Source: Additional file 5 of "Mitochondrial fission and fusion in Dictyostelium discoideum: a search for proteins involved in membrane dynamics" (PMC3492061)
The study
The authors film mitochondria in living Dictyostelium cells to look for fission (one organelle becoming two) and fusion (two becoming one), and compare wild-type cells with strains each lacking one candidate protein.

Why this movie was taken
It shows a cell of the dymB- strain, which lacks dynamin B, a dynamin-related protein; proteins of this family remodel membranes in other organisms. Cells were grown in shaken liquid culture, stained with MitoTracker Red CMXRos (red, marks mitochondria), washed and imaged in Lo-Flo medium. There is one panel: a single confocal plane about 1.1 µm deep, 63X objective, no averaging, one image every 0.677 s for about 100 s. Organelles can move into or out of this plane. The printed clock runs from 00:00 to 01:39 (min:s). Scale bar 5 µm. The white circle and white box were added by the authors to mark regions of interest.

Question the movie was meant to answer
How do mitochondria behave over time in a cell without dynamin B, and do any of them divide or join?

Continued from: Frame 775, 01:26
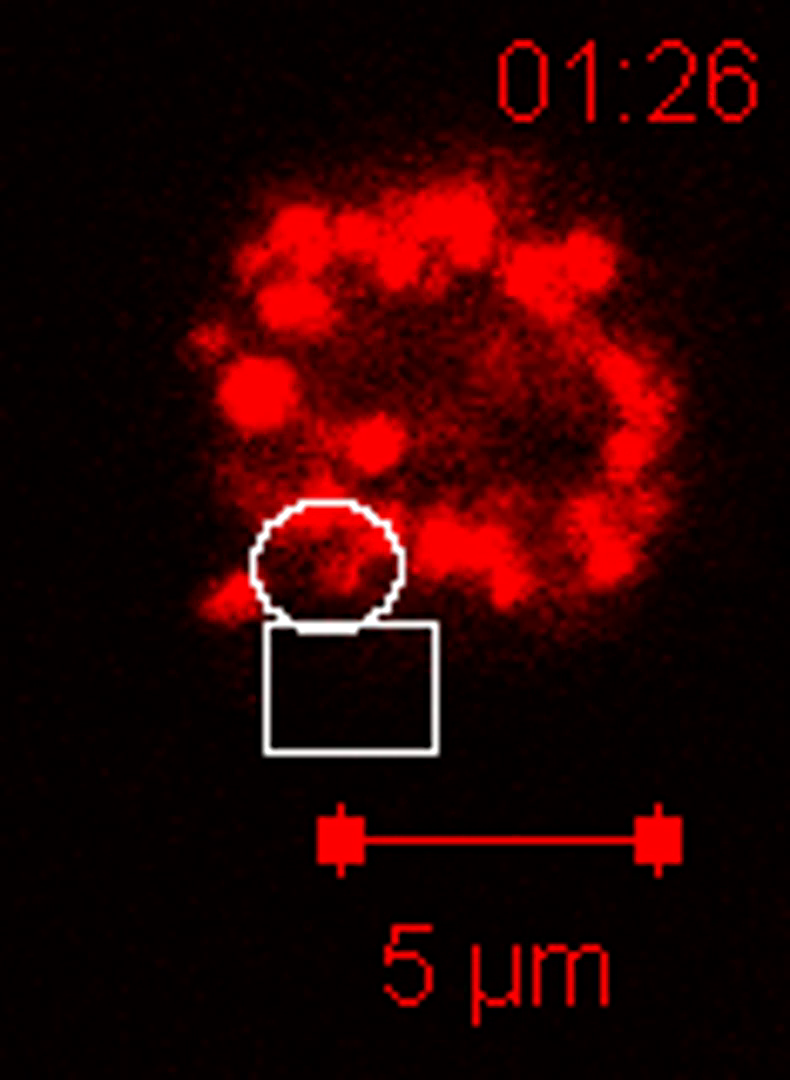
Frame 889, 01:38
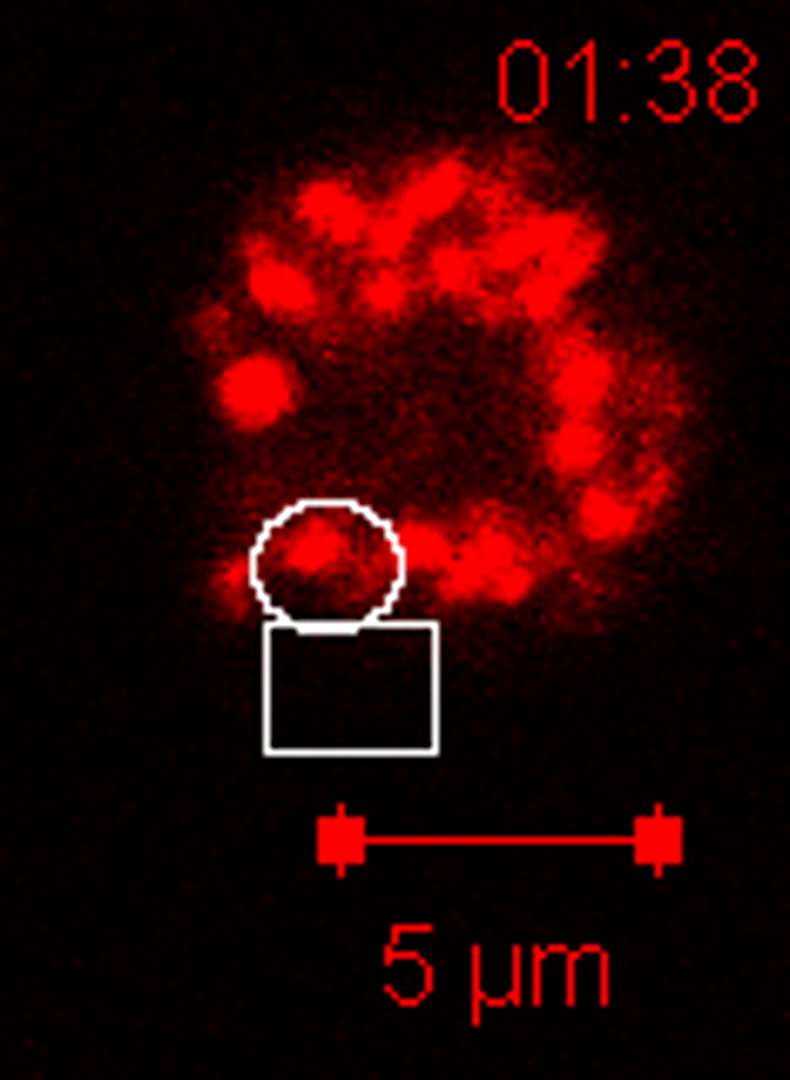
The mutant's mitochondria finish packed in a beaded rim as the dark interior clears completely. The last inner mitochondrion drifts only about 0.8 µm in ten seconds, slower than the 0.11 to 0.17 µm/s averages reported for untreated wild-type Dictyostelium mitochondria (PMC4801864), which fits gentle displacement by a vacuole or nucleus better than a motor-driven run. It touches the circled arc by about 01:29 and is lost by 01:38, leaving one compact body in the circle. Fusion is possible, but the survivor is no larger, so leaving the plane is likelier.

Across the interior, a continuous margin strand becomes separate beads by 01:32, while a dimmer outer strand fades. A thin link to the upper group forms by 01:36 and weakens by 01:38, again fitting contact and release. The candidate fusion beside the circle shows lobes and notches from 01:32, weakening that reading.

Thus, without dynamin B, mitochondria stay discrete, mobile and in changing contact; division and joining remain possible but unproven in this single plane.

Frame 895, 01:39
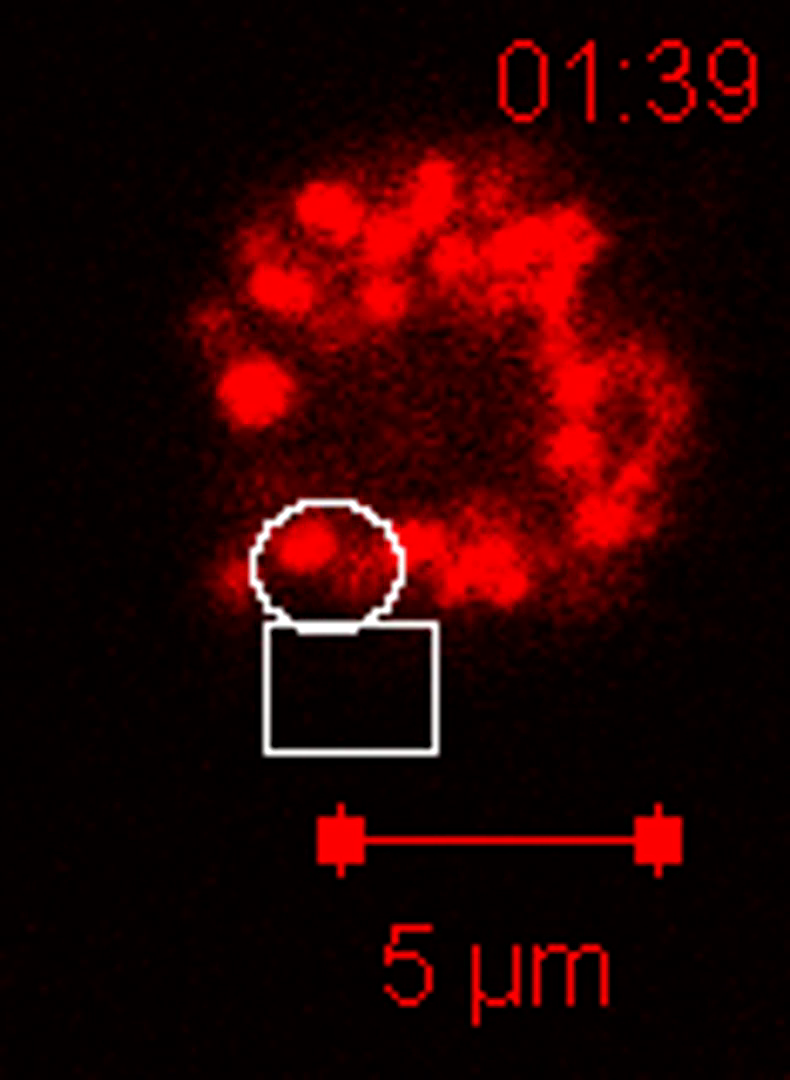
The mutant's mitochondria re-form, within a single time step, the link that had just weakened. The upper group extends a narrow tail along the edge of the dark interior until it meets the margin beads, whose rounded outlines and waists persist. A connection that forms, weakens and returns within about three seconds fits neighbours brushing together better than repeated fusion and fission, although one second of contact cannot exclude a brief membrane merger.

The dim outer strand also regains signal and curves back to the lowest bead, enclosing a small dark space. It was therefore probably hovering at the edge of the plane rather than lost. In the upper group, the oblique rod turns more upright and its join to the neighbour narrows, probably through tilting.

The circled mitochondrion rounds up slightly without dividing, and the large margin one stays put. Without dynamin B, contacts keep changing to the end, with division and fusion still unproven.

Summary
Mitochondria in this dynamin B mutant act as a crowded population of separate, mobile organelles that keep changing neighbours. MitoTracker loading suggests they were energised. At 00:00 many were packed into one half of the cell, and by 00:02 the groups were already loosening. Some bodies travelled at about 0.4–0.5 µm/s (around 00:53–00:56), above the 0.11–0.17 µm/s averages reported for untreated wild-type cells (PMC4801864) and consistent with runs on microtubules, although cytoplasmic flow could contribute.

Candidate divisions appeared in the box (00:01–00:02 and 00:12–00:29) and circle (00:30–00:34). Candidate fusions appeared at the margin (00:48–00:53) and in the circle (01:08–01:12). Most contacts reversed within seconds or ended when an organelle left the plane. A dark interior was present from the start; from about 00:38, perhaps as a vacuole or the nucleus entered the section, mitochondria collected around it. The rim closed by 01:06, opened into mostly round bodies by 01:14, and formed again as a beaded rim by 01:38. Meanwhile the cell drew back from the box. Losing dynamin B therefore neither stopped movement nor left this cell with a single fused network.

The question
The movie answers partly. It clearly shows that mitochondria without dynamin B stay discrete, move, and repeatedly touch and separate; 00:18, 00:38, 01:14 and 01:39 show this changing arrangement. It also shows sequences that look like division and joining. In the paper's four companion movies the box marks a fission and the circle a fusion, so the authors probably saw both here. The best candidate fission is in the box at 00:01–00:02, where a body stretches, necks and leaves a bead that stays apart for about five seconds; it resembles the fission marked in the wild-type movie. Others are in the box (00:12–00:29), in the circle (00:30–00:34) and on the dark interior's edge (01:08–01:14). The best candidate fusions are at the margin (00:48–00:53) and in the circle (01:08–01:12): each pair approaches, moves together and becomes one body, the pattern counted as fusion in a later Dictyostelium study with the same imaging settings (PMC4801864). Tethered neighbours or organelles crossing the thin plane could still explain each, and signal saturation hides fine bridges. A review of other work describes cells lacking dynamin B as competent for mitochondrial fission (PMC8565484), which fits. One mutant cell cannot show whether rates changed.

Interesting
1. Mitochondria often pair, sometimes move together, and part within one to five seconds. This could reflect reversible tethering or brief "kiss-and-run" fusion. I am confident of the contacts but not of their cause. Photoactivating a matrix fluorescent protein in one mitochondrion, with fast 3D imaging, would show whether contents pass to its partner.

2. The cell itself retreats from the box side. Its margin there draws back about 2 µm, the opposite margin advances about 0.6 µm, and the section shrinks from about 60 to 48 µm², so mitochondria probably ride with a cell that is moving or changing shape. The final dark interior, about 5 by 3.5 µm, seems large for a nucleus alone. Loss of dynamin B is reported to make the contractile vacuole more tubular and its large cisternae contract less (PMC8565484), so an enlarged vacuole is possible; confidence is low. Membrane, nuclear and contractile-vacuole markers would separate these options.

3. One large margin mitochondrion moves less than about 0.2 µm from 01:20 to 01:39 while others keep rearranging. It may be anchored, or simply between transport runs; confidence is low. Tracking many mitochondria with labelled microtubules and actin, before and after nocodazole or latrunculin, would test this, with wild-type cells showing whether dynamin B matters.

